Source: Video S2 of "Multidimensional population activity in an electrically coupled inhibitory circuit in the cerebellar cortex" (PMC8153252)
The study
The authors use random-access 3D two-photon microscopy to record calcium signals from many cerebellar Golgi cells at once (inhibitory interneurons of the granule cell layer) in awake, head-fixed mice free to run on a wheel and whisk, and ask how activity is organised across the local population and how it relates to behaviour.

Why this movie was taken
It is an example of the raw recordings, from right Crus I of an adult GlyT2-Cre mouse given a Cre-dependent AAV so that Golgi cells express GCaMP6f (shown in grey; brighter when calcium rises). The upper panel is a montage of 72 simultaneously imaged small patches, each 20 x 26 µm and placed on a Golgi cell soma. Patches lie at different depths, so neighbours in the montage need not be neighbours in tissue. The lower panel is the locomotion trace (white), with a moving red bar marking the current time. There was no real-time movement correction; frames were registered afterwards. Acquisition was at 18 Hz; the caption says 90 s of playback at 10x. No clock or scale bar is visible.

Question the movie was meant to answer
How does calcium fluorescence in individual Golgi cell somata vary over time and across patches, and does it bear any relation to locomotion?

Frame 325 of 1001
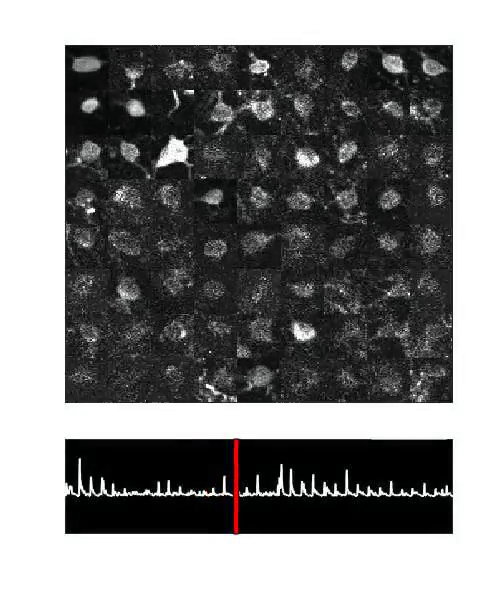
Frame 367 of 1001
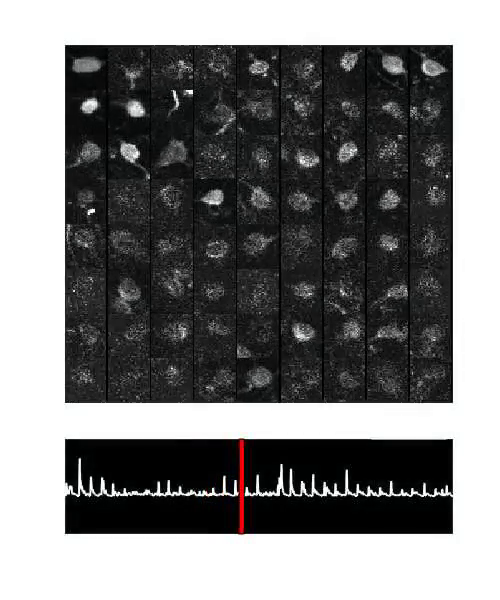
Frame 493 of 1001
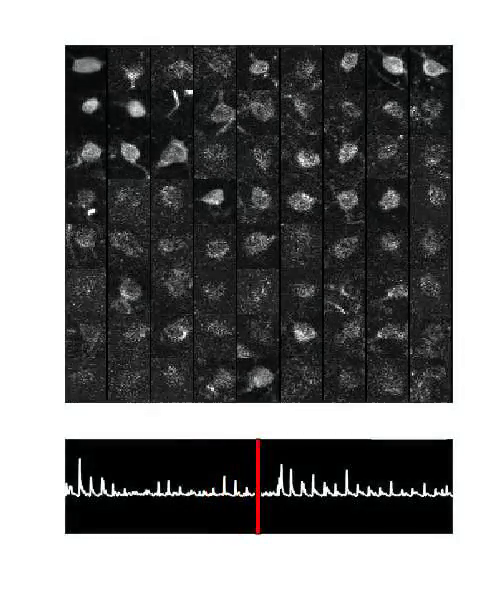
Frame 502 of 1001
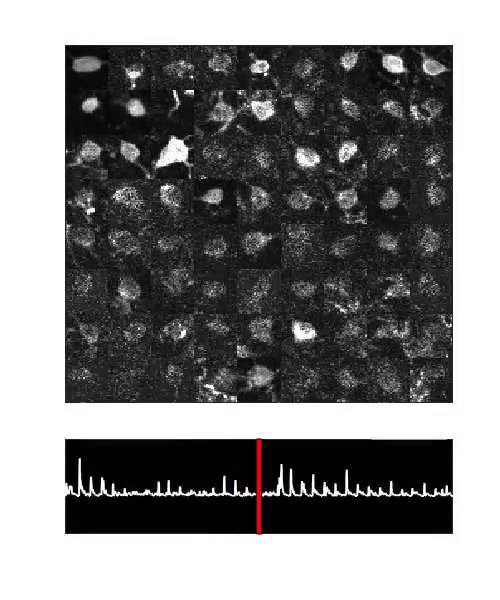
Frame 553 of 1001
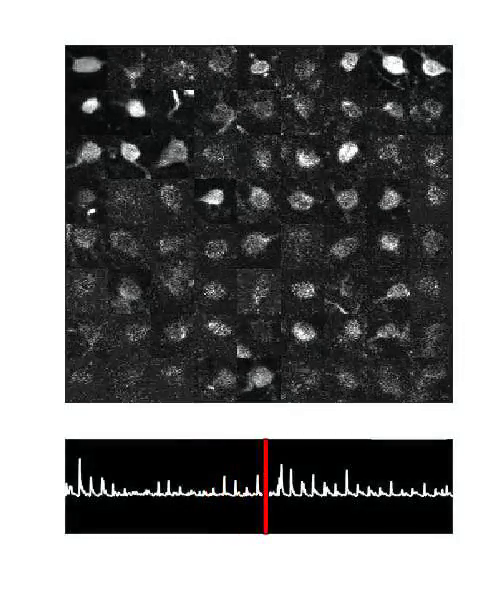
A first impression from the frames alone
Most later surges start at a similar phase of the 86-frame cycle, with or without running. Seen in the notes' timings: breaks at 299, 473, 559, 645 and 731, continued to about 817 and 903, place surge onsets at 323, 499, 593, 679, 755, 847 and 943 some 24 to 40 frames after a break; the weak rise near 409 also sits about 24 frames after one. Wheel peaks sit about 16 to 32 frames after a break. Two cycles separate the variables: the cycle from 213 has a wheel peak near 237 but no calcium rise, while the cycle from 559 has no clear wheel peak yet surges at 593. Inference: a repeated event such as a stimulus, or the animal's response to it, may drive Golgi cells and running in parallel, so raw calcium-wheel correlation would mix a shared trigger with any direct coupling. Onsets near 15, 188, 451 and 625 fall about 60 to 66 frames after a break, possibly a second phase. The background mentions no trials.

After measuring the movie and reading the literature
Running, more than Golgi-cell surges, follows recording trials
In this one recording the mouse's running bursts recur about once per recording trial, even where the paper's figure marks no air puff, while the Golgi-cell brightness surges follow that cycle only loosely, and the movie cannot tell whether individual surges happened with or without running.

The reader proposed that Golgi-cell surges begin at a common phase of an 86-frame cycle, with or without running, and suspected a repeated stimulus. The cycle is real, running follows it closely, and the surges follow it weakly. The comparison with running cannot be made from this movie.

The cycle is most likely the recording trial. At frame 645 brightness falls between neighbouring decoded samples in 70 of 72 patches, median 31%, which suggests a splice rather than calcium decay. Methods describe 10-20 s trials. Some predicted breaks show no step.

Surges are the weak part. All 15 rises found without regard to phase give R=0.20, p=0.56. The four largest between 299 and 730 agree well, but the last three slip later each trial. The reader's seven give p=0.09 when intervals are shuffled.

A repeated stimulus does exist. Fig 1D plots this session with one whisker puff per trial in two blocks, and the authors report that puffs evoke Golgi activity, whisking and running. They also compare puff trials with and without late behaviour, and responses persist in both for the main classes (Fig S6D). The confound the reader raises is therefore already addressed in the paper. By wheel-peak matching, which I did by eye, frames 299-645 fall in the block with no marked puffs, so puffs cannot account for phase there if the bar is right.

The two cycles said to separate surges from running carry no weight. As drawn, the images match the wheel no better than shuffled trials do (p=0.45), and calcium and wheel heights do not correlate over 11 trials (rho=0.27, p=0.42). I suspected the images are out of step with the wheel. The best offset, r=0.47 at 156 frames, is also no better than shuffled trials (p=0.36), so that evidence fails; a mismatch with Fig 1D by eye keeps the suspicion near even. The other wheel movie gives 0.71 as drawn, but running explains little of the common activity overall (0.17).

One thing is left. Before bar frame 640, 17 of 17 running peaks fall at the same part of the trial, 19 of 22 at a lower threshold, although Fig 1D marks no puffs there. This is one session, its cause is untested, and unmarked puffs or a rig sound would suffice. The nearest opened papers are the source and two on puffs and running elsewhere. The trial log would settle it.

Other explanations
1. Images and wheel are aligned, and the two cycles (213, 559) truly separate surges from running, perhaps through whisking (about 35%). For: caption; whisking explains more of the common mode than running (0.36 against 0.17). Against: the mismatch with Fig 1D by eye. Whisking is not shown in the movie.
2. The surge clustering is onset selection plus roughly one slow surge per trial length (about 50% as the full account). For: R=0.20 over 15 rises; interval shuffle p=0.09. Against: four tight large rises in 299-730.
3. The sudden falls are biological (under 5%). Against: 70 of 72 cells, median -31% in one decoded step. Omitted time at a trial boundary is likely (inferred), though Methods call trials continuous.
4. Bleaching, saturation or focus make the surges (under 10%). Against: they rise and fall; 5 of 72 patches have >2% saturated pixels. The 731 noise step is instrumental.
5. Running in the unmarked block is locked by unmarked or sham puffs, a rig sound, or expectation (cannot be separated).

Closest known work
PMC8153252 (source, opened): nearest. Same session; already reports puffs driving Golgi activity, whisking and running, and shows puff trials with and without late behaviour (Fig S6D). Left over: trial-locked running in the block with no marked puffs, plotted in Fig 1D and not discussed in the text I read.
PMC3411825 (opened, passages): lobule IV/V granule layer in mice; puffs and locomotion each raise activity, and puffs add less during locomotion. Differs: trunk puffs, multiunit and granule-layer cells, no trial-locked unstimulated running in the passages read.
PMC12217477 (opened, passages): midbrain; puffs and sounds evoke running, and a button noise alone gave a signal in some mice. Differs: brain area, freely moving.
PMC11780355 (search result only, not opened): GlyT2 interneurons in Crus 1 during whisking.

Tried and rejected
Image-wheel offset as proof of misalignment: best r=0.47 at +156, but 400 trial-shuffled wheel traces reach a median of 0.45 (p=0.36), so rejected; the alignment as drawn is equally unsupported (p=0.45 within half a trial). Before 731 the best offset is +156 (0.49), after 731 it is elsewhere (0.62 at 328 and at -864). One-trial shifts of +/-86 frames (r=0.05, 0.07) and stretching by 0.9-1.1 did not help. Registration shifts and black grid lines follow movement as much as breaks. Cell-by-cell matching to Fig 1D by eye was indecisive. The first registration script failed.

